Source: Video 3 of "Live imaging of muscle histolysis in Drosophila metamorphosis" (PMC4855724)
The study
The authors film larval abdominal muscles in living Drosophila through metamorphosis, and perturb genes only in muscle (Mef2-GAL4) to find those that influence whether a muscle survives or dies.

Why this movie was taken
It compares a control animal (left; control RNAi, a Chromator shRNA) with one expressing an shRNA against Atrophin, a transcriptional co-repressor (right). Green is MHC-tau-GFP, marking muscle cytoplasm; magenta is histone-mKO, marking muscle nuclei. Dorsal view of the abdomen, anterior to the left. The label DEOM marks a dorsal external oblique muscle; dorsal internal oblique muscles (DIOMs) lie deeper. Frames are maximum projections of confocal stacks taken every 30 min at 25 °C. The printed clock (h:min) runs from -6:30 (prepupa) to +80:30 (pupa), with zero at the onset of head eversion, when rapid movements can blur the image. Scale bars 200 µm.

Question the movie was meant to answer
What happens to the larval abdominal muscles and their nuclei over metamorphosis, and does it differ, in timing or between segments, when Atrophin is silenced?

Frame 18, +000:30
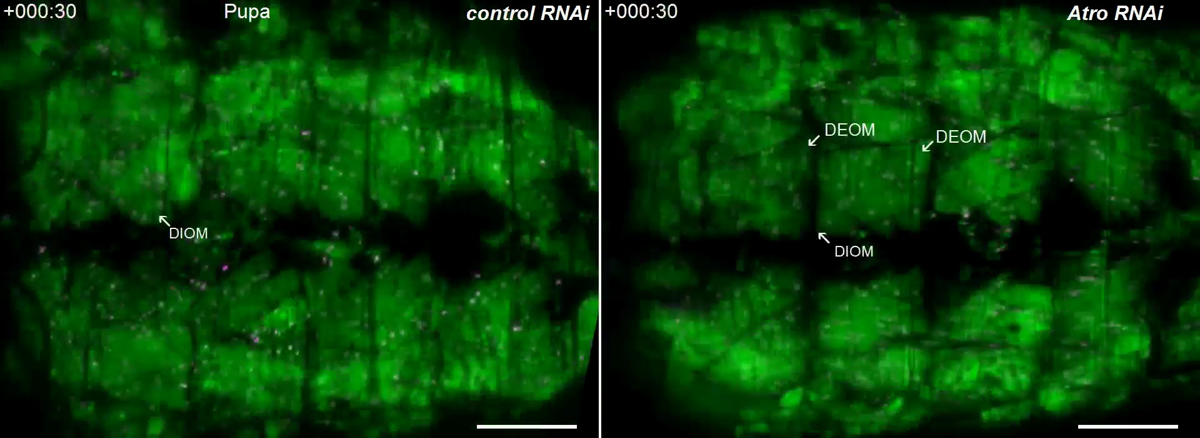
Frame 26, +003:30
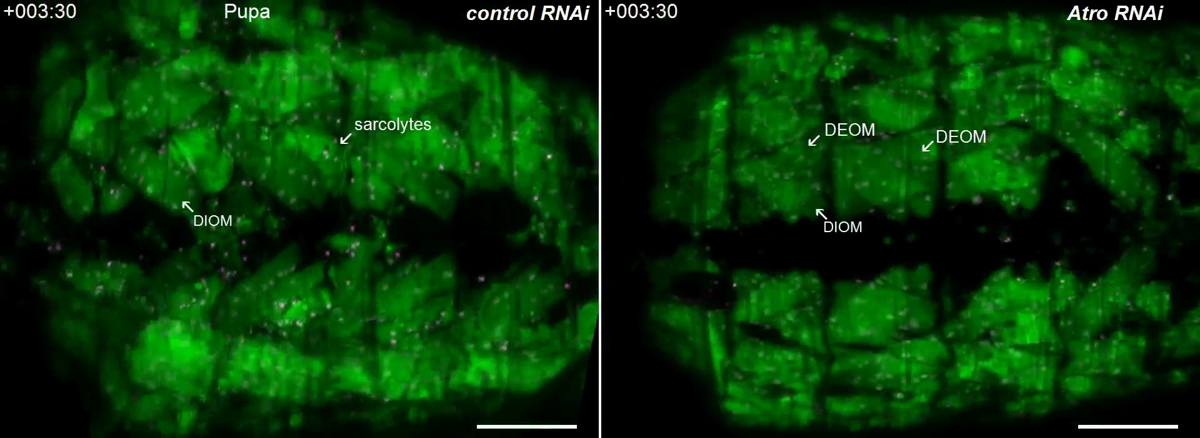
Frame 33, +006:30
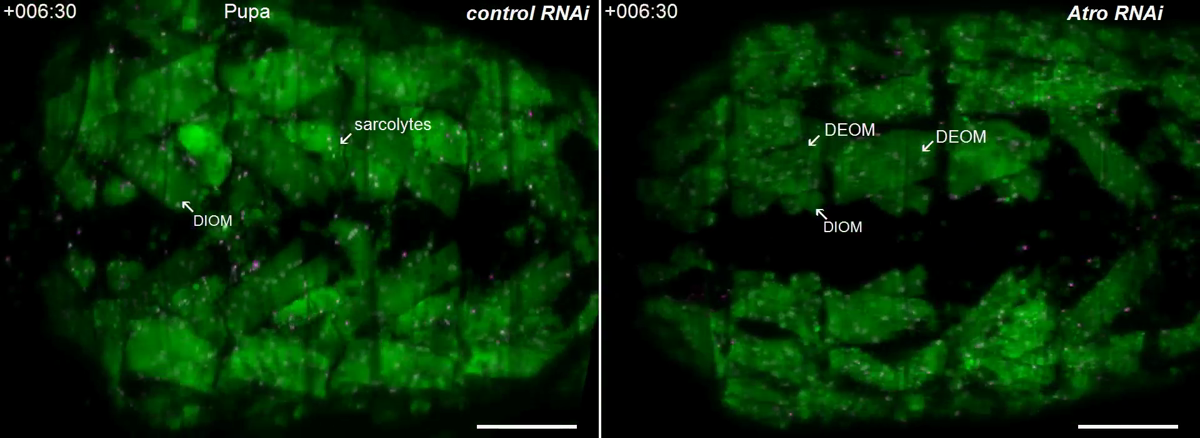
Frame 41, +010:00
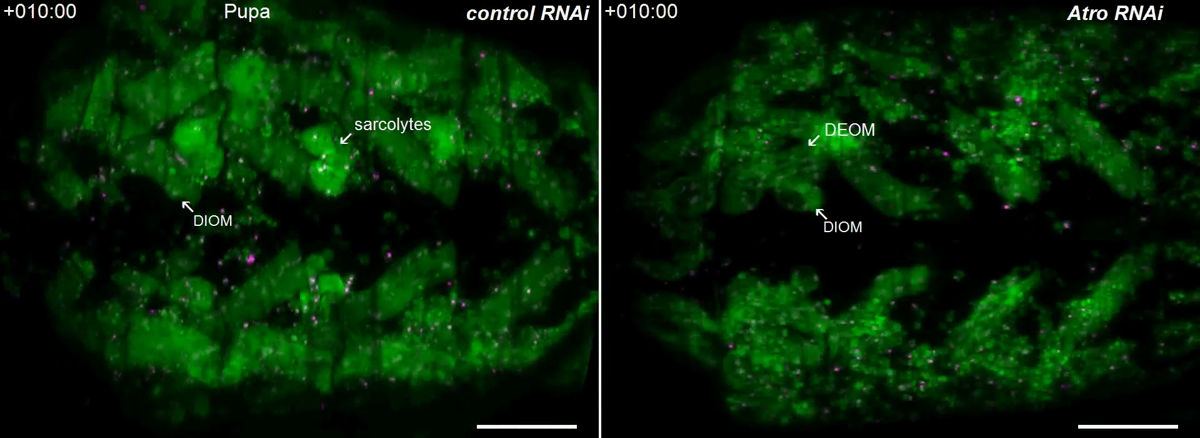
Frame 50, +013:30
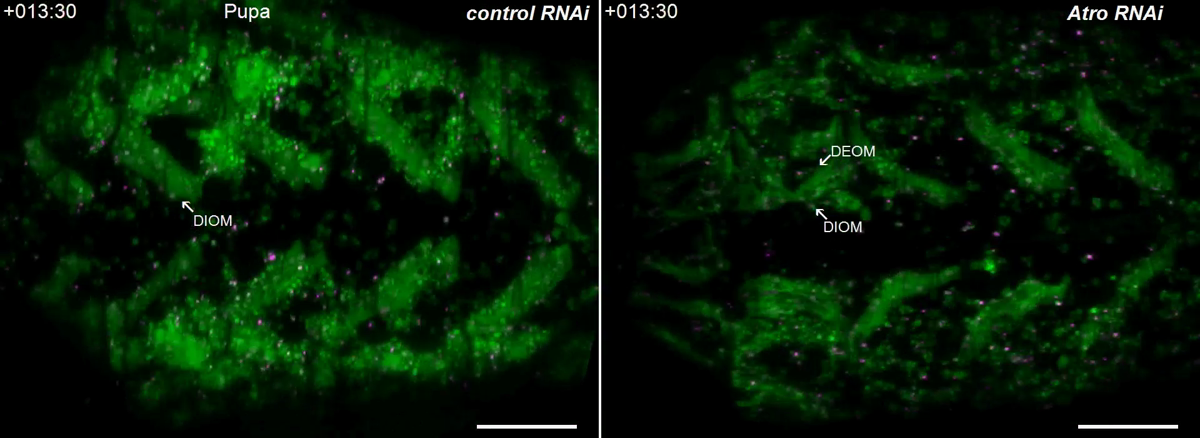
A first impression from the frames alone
Delayed DEOMs are dismantled faster, so both genotypes finish breaking down in the same late window. Seen: the control's failed fibre beside the labelled DIOM stays a compact, rounded mass from about +3:00 to +13:00, then crumbles within half an hour. Control lateral sheets open into holes mostly after +11:30. In the silenced animal, the labelled mid-abdominal DEOM goes from intact to gone in about 2 to 3 hours (+7:00 to +9:30), and posterior debris disperses by about +11:30. Fibres that begin dying many hours apart therefore end close together. Inference: fibre-intrinsic detachment and rounding (Atrophin-sensitive) may be separate from fragmentation, which may wait for a systemic gate such as phagocyte arrival or the rising pupal ecdysone titre. Established: ecdysone rises toward its large pupal peak at roughly this stage.

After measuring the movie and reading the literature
Shared late muscle break-up not seen in other pupae
In this film, muscles that start dying late break up quickly and finish within hours of a control pupa's muscles that started earlier, but the control pupae in the two other films finish much sooner, so the overlap is probably particular to this pair of animals and not a common body-wide signal.

Two groups of larval muscle overlap in the fly abdomen: doomed external fibres (DEOMs) and persistent internal ones (DIOMs). The first reader saw fibres that began dying hours apart finish close together, and proposed a body-wide signal that gates fragmentation.

The components are largely real, in one animal of each genotype. In the control, the A2 fibre beside the labelled DIOM has contracted by +1 to +2 h, stays compact to about +11, turns granular at +12 and disperses by +14. It loosens over 1.5-2 h, not half an hour. Its A3 neighbour disperses at +11. With Atrophin silenced, the left A3 fibre is a sheet at +6, an oval by +8 and gone from its place at +9:30; the right follows about an hour later. Texture measurements roughly agree but also rise where the A2 fibre survives, so frame readings carry the weight. The shared window is loose, +8:30 to +14.

No experiment here tests a gate directly: no hormone or haemocyte was labelled or changed. The available comparison goes against it. In 2 of 2 other control pupae the medial DEOMs break far earlier: about +2 to +5:30 in Video 2, also at 25 °C, and +1 to +3:30 in Video 1 at 22 °C. The silenced A2 fibre passes the window unharmed.

The outlier is therefore this control. It also looks slow: its left DIOMs swing toward the body axis at +22 to +24, against +14 to +17 in Video 2's control and the silenced animal, and it does not show the eclosion-time movements expected near +75. But slowness is not sufficient. Contraction was on time, 22 °C animals shatter early all the same, the orientation index failed on this control's right side, and late DIOM regrowth lags by only a few hours. Local access of haemocytes, reported to mediate fragmentation, may contribute; this is untested. Nor can a modestly faster break-up under Atrophin RNAi be excluded, because contraction in the other controls started before filming or during the blur.

The paper already shows the component timings: break-up within 5-7 h after +5 in the text and the compact control mass at +12 in Fig. 8. It does not compare intervals. The useful residue is a caution: 'disintegrated at +5 h' includes at least one contracted but unfragmented fibre, and this pair of animals is poorly matched in stage. I put chance overlap with an outlying control at about 60%.

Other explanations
1. Systemic gate on fragmentation (ecdysone): about 5%. For: within this movie most fibres break between +8:30 and +14. Against: 2 of 2 other controls break by about +1 to +5:30; masses within one animal differ by hours; the Atrophin A2 fibre passes through unharmed (83% of 40 A2 fibres survive in Fig. 9b). TOR-DN fibres stay in large clumps to +20:30 (22 C, unusual death, weak). Not directly tested: no hormone manipulation.

2. Local limit such as haemocyte access: about 20%. For: haemocytes are reported to mediate fragmentation (PMC12393715), and pace alone does not explain this control. Untested: no haemocyte label.

3. Atrophin-silenced fibres truly fragment faster after contracting: about 10%. Intervals: about 2-2.5 h in silenced A3 against about 8-12 h in this control. Other controls only bound it: Video 1 control goes from curved edges at -1:00 to shattered at +1 to +2, through a blurred head eversion; Video 2 starts at +1:00 with masses already contracted, so its left A3 gives at least 1-2 h and its right A3 at least 4 h. If contraction began at -2 h as in Fig. 2, these are 4-7 h, longer than the silenced fibre. So a modest genotype difference is NOT excluded.

4. Imaging artefact: under 2%. Saturation under 0.2% of pixels; duplicates carry correct clocks.

Remainder: unknown.

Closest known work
Nearest: PMC4855724 (source; opened). Same delay, same shrink-and-break of A3, same persisting control mass in Fig. 8. Left as new: only the side-by-side interval comparison, which rests on one animal per genotype.

PMC6030163 (Thin/DIAP1; opened passages): DEOM1 histolysis begins by 8 h and is lost by 12 h after puparium formation, DEOM2 by 24 h, with apoptosis as main mediator and ecdysone timing. Same muscles; fixed tissue, no interval analysis.

PMC12393715 (opened passages): haemocytes break larval muscle into sarcolytes. Covers the phagocyte idea; no Atrophin, no two-step DEOM timing. It cites Ghosh 2020 (PMC7612856), which I could not open.

PMC3863427 and PMC3812043 (search abstracts only): ecdysone activates or regulates haemocytes. Plausibility only.

PMC4785973: seen only as a citation, not opened.

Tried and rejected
Fixed-box texture as a fragmentation clock: follows the break-ups but also rises in the surviving A2 region, supportive only. Structure orientation as a DIOM-swing clock: usable on the left of this control, the right of Atrophin and both sides of Video 2's control; not usable in the Atrophin left box (low throughout) or this control's right box (no clear fall). TOR-DN as a gate test: suggestive only, different temperature and death. AMPK panel: medial DEOMs mostly gone at +1:00, but some clumps last to about +9:30 or later, so long-lived clumps are not unique to this control; identity uncertain. Duplicates and saturation excluded as cause. My first version called the finding an artefact of a slow control at 75%; lowered, because contraction was on time and slower 22 C animals still shatter early.

